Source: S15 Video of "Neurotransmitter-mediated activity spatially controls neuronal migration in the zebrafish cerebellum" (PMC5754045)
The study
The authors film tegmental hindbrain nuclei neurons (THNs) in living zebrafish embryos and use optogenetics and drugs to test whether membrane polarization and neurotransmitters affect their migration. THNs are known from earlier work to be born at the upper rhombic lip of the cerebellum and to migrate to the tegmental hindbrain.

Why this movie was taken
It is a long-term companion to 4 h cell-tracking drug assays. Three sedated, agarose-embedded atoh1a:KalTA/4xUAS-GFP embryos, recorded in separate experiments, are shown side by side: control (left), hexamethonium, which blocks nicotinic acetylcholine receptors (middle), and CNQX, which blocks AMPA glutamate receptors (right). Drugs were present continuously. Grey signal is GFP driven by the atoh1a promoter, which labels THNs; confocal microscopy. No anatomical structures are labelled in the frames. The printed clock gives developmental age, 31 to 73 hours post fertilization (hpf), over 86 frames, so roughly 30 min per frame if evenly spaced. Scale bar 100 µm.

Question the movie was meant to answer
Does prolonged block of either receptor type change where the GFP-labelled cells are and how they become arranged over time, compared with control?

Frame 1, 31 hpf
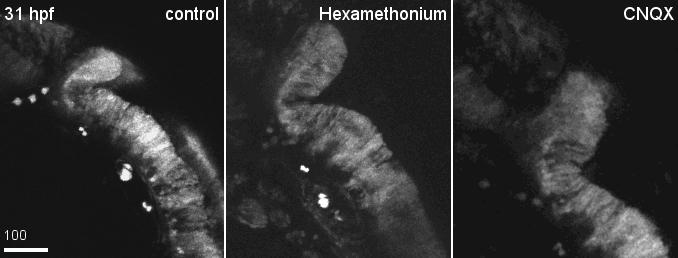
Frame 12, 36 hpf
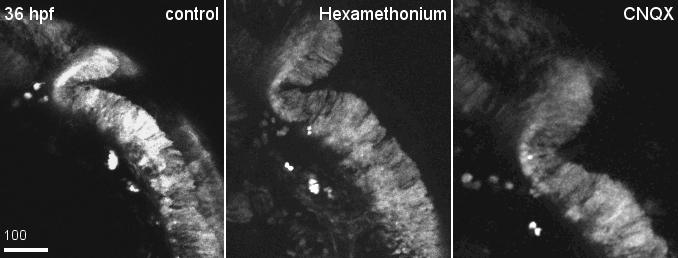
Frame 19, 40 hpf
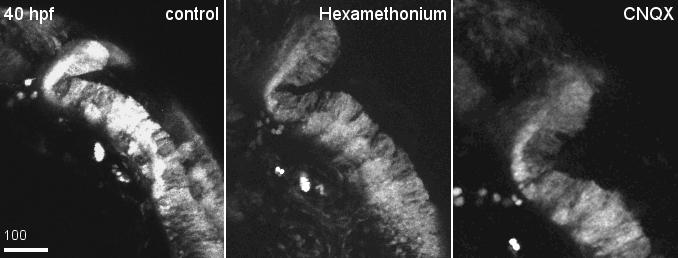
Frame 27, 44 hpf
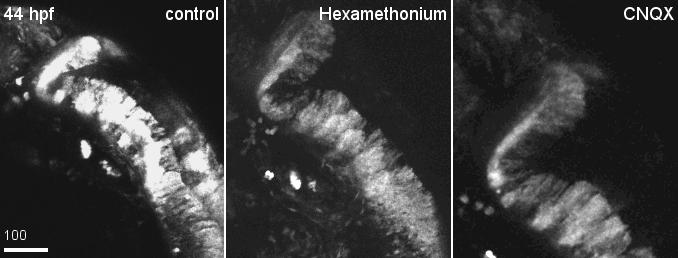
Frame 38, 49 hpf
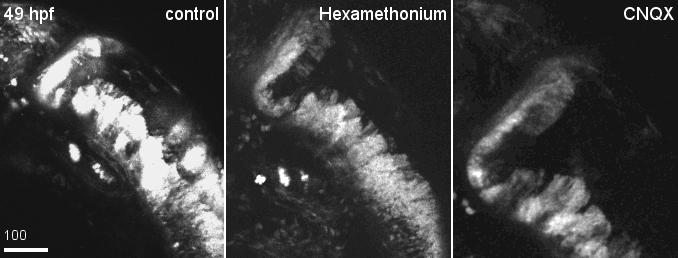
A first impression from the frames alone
Small GFP-positive bodies transiently line up between the ventral MHB and an outlying row of cells. Seen: more rounded cells appear in the CNQX row from about 33 to 38 hpf. From 36 to 43 hpf, small compact bodies occupy the gap between this row and the bend; by 45 to 46 hpf one remains, then none is visible. Loose cells next to the bend also accumulate in the other two embryos. Notes 0 and 1 left these cells unidentified. Inference: a few labelled cells may leave the MHB end singly, before or alongside the compact knot. They could instead be peripheral atoh1a-positive cells (for example lateral-line hair cells) or cells drifting through the plane. No single body was followed leaving the bend.

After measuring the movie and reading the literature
Glowing bodies by brain bend never join row
In one drug-treated zebrafish embryo, three small glowing bodies line up for a few hours beside a bend at the front of the hindbrain; none of the three could be followed into the neighbouring row of cells, and short-lived bright pairs also occur near the hindbrain in the other two embryos.

First, the limit: the tests that would settle this, depth, a brain-surface stain and a lineage label, cannot be run on this movie. Whether the bodies are inside or outside the brain, and what they are, is untested.

Tegmental hindbrain neurons run down the midbrain-hindbrain boundary and gather at its ventral end. The first reader saw small GFP-positive bodies between that end and an outlying row of cells in the CNQX embryo, and suggested neurons might leave the brain singly.

The bodies are real: three, in one embryo. Two emerge from the outer brain edge at about 36-37 hpf, a third under the bend a few hours later, and they form a file from about 41.5 to 43.5 hpf before merging in projection with the bright tissue. They are narrower than row cells, 8.8 against 11.9 µm.

None of the three was seen to join the row. The middle body came as close as 18.7 µm to the nearest row cell at f20, then receded; the lower came to 22 µm with almost no trend in the gap. The upper body kept its offset from the bend. They are not motionless: the lower two drift upwards, towards the bend, at 2-4 µm/h relative to the row. That is within reach of plotted migration speeds, but tissue shear would look the same, and the direction is not into the row.

The row grew another way. Three of three added cells began as dim spots in or beside the row and brightened over hours, shifting up to about 21 µm as the row deformed. In the control embryo the row exists at 28 hpf, just outside the brain outline in transmitted light; S1 is that same embryo, so this is one animal. One control cell bears a thin process, so a cranial sensory neuron is a fair guess, no more.

Bright doublets are seen in 3 of 3 embryos, though the control one lies away from the bend and may be a different object, and the hexamethonium one may be hidden rather than lost. With one embryo per drug, no drug effect can be claimed.

Fig 1B and S4 Fig show such cells unlabelled; Figs 4, 6 and S5 do not show the row. Escape of rhombic-lip neurons is known in Netrin-1 mutant mice, and of zebrafish facial motor neurons through laminin holes absent in wild type.

Conclusion: an unidentified bystander population, low interest. Emigration into the row is unlikely, about 5%.

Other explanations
1. Single THNs leave the MHB and join the row (first reader): ~5%. For: bodies first appear touching the GFP-positive wall by the bend; the middle one drifted ~5 px towards the row at f18-20. Against: it then moved away (gap slope +2.5 µm/h); 0 of 3 arrive; 3 of 3 new row cells appear otherwise.
2. Bodies are single rhombic-lip or hindbrain neurons still within the brain margin: ~20%. For: the upper one rides with and merges with the knot; the other two drift towards the bend at 2-4 µm/h. Against: the lower two lie outside the visible GFP contour; depth unknown.
3. Bodies are dying cells or debris (one form of the best explanation): ~35% for the bodies. For: small, round, very bright, paired, disappearing. Against: they persist 6-7 h, and no fragmentation or engulfment is resolved. No death marker.
4. Hair cells or precursors: ~5-10% for the row, somewhat more for the doublets. For: tether cells form in pairs (PMC5612237). Against for the row: spaced single cells, one with a process. No marker.
5. Focus or drift artefact creating the bodies: <5%. Against: they are tracked over 13 frames as separate round objects. Focus may still contribute to appearance and loss. The whole-panel registration test is blind to local shift and z drift, so it does not settle this.

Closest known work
Nearest for the proposed exit, opened in passages: PMC5877811. Atoh1-lineage rhombic-lip neurons escape the hindbrain along nerves V, VII and VIII in Ntn1 mutant mice, shown by lineage label. Same: rhombic-lip lineage and a possible brain exit. Differs: species, mutant, label. Nothing is left as new, since no exit is seen here.
PMC2857861 (opened in passages): zebrafish facial motor neurons exit through laminin holes in aPKC or laminin-deficient embryos; holes never seen in wild type. Lowers the prior.
PMC5612237 (opened in passages): paired otic tether cells by 21 hpf; a lead for doublets only.
PMC6132429 (opened in passages): same lab, THN clusters; no outlying cells found in passages searched.
PMC5754045 (source; passages and figures): shows but does not name the cells.
Abstract only: PMC9901935 (atoh1a marks Merkel cells), PMC6415755 (cranial sensory reporter).
Left as unreported: only that three unidentified bodies line up briefly in one embryo.

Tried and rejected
Automatic tracking of the lower body hopped onto row cell R4 between about f17 and f26; replaced by per-frame peaks refined by centroid. The seeds in a check were assigned by eye from a check, so identity between the two lower bodies at f16-17, where they nearly fuse, is not certain. Gaussian fits were contaminated by neighbours; replaced by minimum-axis profiles. My first claims of a fixed 25-35 µm gap, no trend, and bodies 'staying put' were too strong and are withdrawn. Whole-panel registration was not relied on. A check's trace of a small control body jumped between objects and is unused. S1 as a replicate was rejected (same embryo). CNQX specificity cannot be claimed: one embryo per condition, doublets in 3 of 3.

